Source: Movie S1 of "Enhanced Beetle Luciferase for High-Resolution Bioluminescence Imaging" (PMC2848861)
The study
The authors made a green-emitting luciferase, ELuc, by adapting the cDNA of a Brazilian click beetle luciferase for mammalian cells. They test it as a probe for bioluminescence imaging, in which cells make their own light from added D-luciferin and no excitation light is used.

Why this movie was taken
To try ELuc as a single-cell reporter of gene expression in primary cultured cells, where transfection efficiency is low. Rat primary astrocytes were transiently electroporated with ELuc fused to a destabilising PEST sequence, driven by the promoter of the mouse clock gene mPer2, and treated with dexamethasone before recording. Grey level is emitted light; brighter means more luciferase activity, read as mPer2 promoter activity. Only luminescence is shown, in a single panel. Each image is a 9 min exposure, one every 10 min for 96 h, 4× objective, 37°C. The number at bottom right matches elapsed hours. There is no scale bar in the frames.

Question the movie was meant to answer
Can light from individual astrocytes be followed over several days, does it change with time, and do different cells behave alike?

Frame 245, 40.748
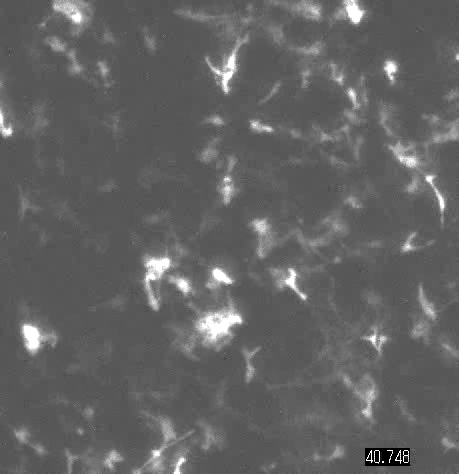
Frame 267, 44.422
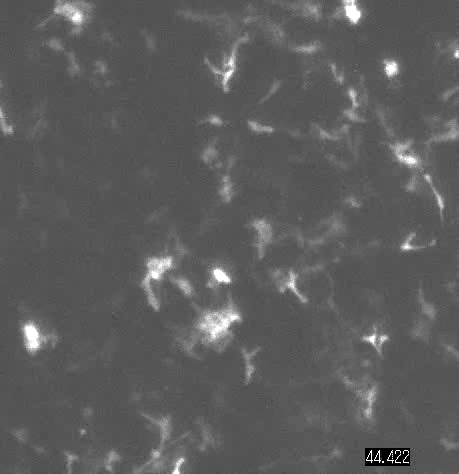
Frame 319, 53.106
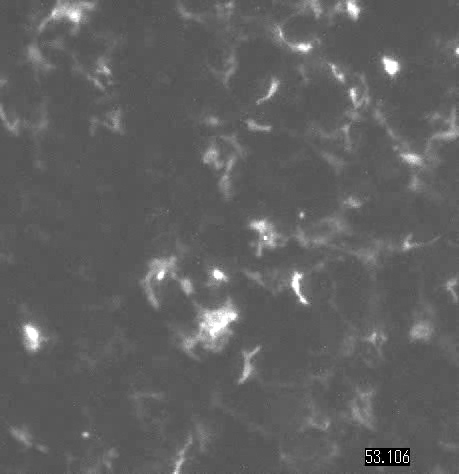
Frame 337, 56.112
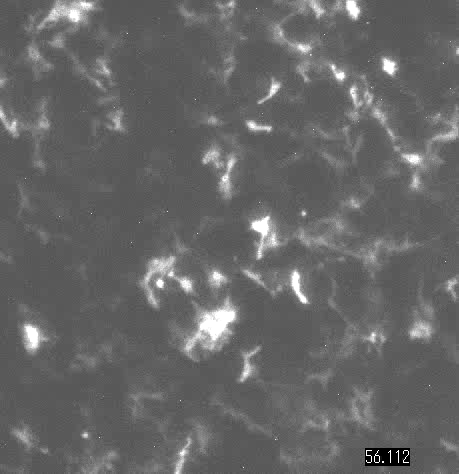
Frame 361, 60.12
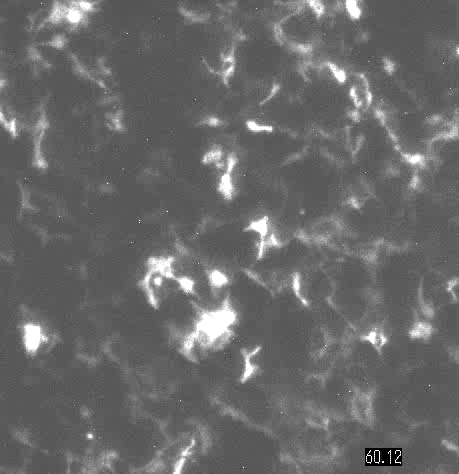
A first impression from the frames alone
One astrocyte appears to cycle roughly opposite to the population for two days or more. Seen: this cell is bright around 49-53 h, when most cells are at or just leaving their low. It is small and dim around 61-66 h, during the broad population peak, and large and saturated at 71-76 h, at the next population low. It shrinks again around 82 h and is large again at 87-96 h. The notes recorded these episodes separately as exceptions; together they look like a repeated rhythm with shifted phase. Established: dexamethasone aligns clocks incompletely, and single-cell periods vary. Inference: this may be a functioning clock in a very different phase, a glucocorticoid-insensitive or differently reset cell, or a cell whose daily rounding alters its light. Saturation blurs the peak times, and compact shape raises peak brightness without more promoter drive.

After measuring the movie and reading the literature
One astrocyte falls out of step with neighbours
One of 40 brain support cells keeps its daily light rhythm in step with its neighbours for two days and then shows about two cycles of 18-20 hours, ending up nearly opposite to them; the paper's own supplementary figure already plots this as cell 14, and the cause is untested.

The first reader saw one compact astrocyte at upper right that was bright when its neighbours were dim. That is in the pixels, for 1 of 40 boxed cells over about two cycles. From 46 to 96 h its light runs against the mean of the other 39 boxes (r = -0.84), dimming at 63 and 82 h, near the field peaks at 61.5 and 84.8 h, and peaking at 73 h, near the field low at 74.6 h. But a phase-randomised test gives p = 0.30 once the cell is treated as the most extreme of 40. The light changes are real; that they oppose the population may be chance.

The change is in light, not just shape. Through the dim phase outline is kept and half-maximum area stays 90-122 pixels while brightness halves and partly recovers. Peaks saturate, yet a ring around the cell and the authors' camera-count trace give the same main timing.

"Opposite to the population" is not the best description. In the first two days the cell follows the field (r = +0.92, +0.93), so an insensitive or differently reset clock is unlikely. It then peaks early, at 54 h against 61 h, at 73 h, and near 93 h in the paper's trace, its lead growing from about 7 to 12 h. The inferred reading, about 50% likely, is a working clock that ran ahead and lost synchrony. Evidence against it is substantial: no single period fits 26-96 h (R2 0.45), a 39 h notch is not circadian, and published fibroblast variability would yield two such short intervals among 40 cells only 0.6-6% of the time. With wider NIH3T3-like scatter it is 62-82%. Mitosis-linked shortening is a serious rival: intervals of about 18 h occur in dividing NIH3T3 cells (PMC4299496), and this cell rounds at 40-42 h, but no division is seen. Metabolic or transcriptional disturbance is equally open. No test of cause can be made with this movie.

The SCN movie showed 0 of 676 points against the population, but coupled tissue is a weak control, and no second astrocyte movie exists.

The source paper already contains the finding. Fig. S4B boxes the cell and S4C trace 14 plots it, matched by shape. The text reports progressive drift out of phase and attributes it to lost synchrony. Independent, variable single-cell clocks are known in fibroblasts (PMC3315561). What remains new is a description of one cell's intervals, so interest is low.

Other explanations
1) Cell-cycle coupling: about 20%. PMC4299496 (NIH3T3): intervals with a division average 21.95 h, about 18 h if mitosis falls mid-interval, and dividing cells leave dexamethasone alignment. This cell rounds at 40-42 h near the 39 h notch. Against: no division seen; culture grown to confluence. Untested.
2) Non-clock changes (stress, ATP or luciferin supply, plasmid state, bursty transcription): about 20%. For: the 36/42 h double peak, rising baseline, poor single-period fit, and notches in other traces, e.g. 28 and 37. Against: two large smooth cycles follow.
3) Glucocorticoid-insensitive or differently reset clock: about 3%. Against: r +0.92 and +0.93 in the first 48 h.
4) Rounding, focus, saturation or display artefact: about 3%. Against: steady half-maximum area, halo ring and camera-count trace share the timing; defocus should conserve summed light, which falls about 3.4-fold. For: rounding does precede the shift, and peaks saturate.
5) Different or overlying cells: about 4%. Position drifts smoothly and outline is continuous 48-71 h; a hidden second cell is not ruled out at 4x.

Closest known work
PMC2848861 (source, opened) is nearest: same cell, same trace, same general explanation. Left as new: only the interval lengths and late opposition of this one cell put into words.
PMC3315561 (opened, passages): 80 primary fibroblasts oscillate independently; cell means 22.5-27.0 h, within-cell SD 1.96 h. Same principle; differs in cell type and in mean periods no shorter than 22.5 h.
PMC4299496 (opened, passages): NIH3T3 intervals about 18 h with mid-interval mitosis, and desynchrony after dexamethasone in dividing cells. Same interval length; division was seen there, not here.
PMC2758999 (opened, passages): Per rhythms in rat and mouse astrocyte cultures; culture-level traces in the passages read.
PMC2776301 (search result only, not opened): noise in single SCN and fibroblast clocks.

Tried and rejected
Rejected as causes: saturation (halo ring, camera counts), rounding as the source of light change, cell swap, near-identical repeated frames (0 found), initial mis-setting. Rejected as claims: a stable anti-phase rhythm (in phase for 48 h) and statistical significance of the opposition (p 0.30 after selection). A single period for the whole record was tried and fits poorly (R2 0.45). The first window included neighbours and was replaced. Paper traces were read by eye.

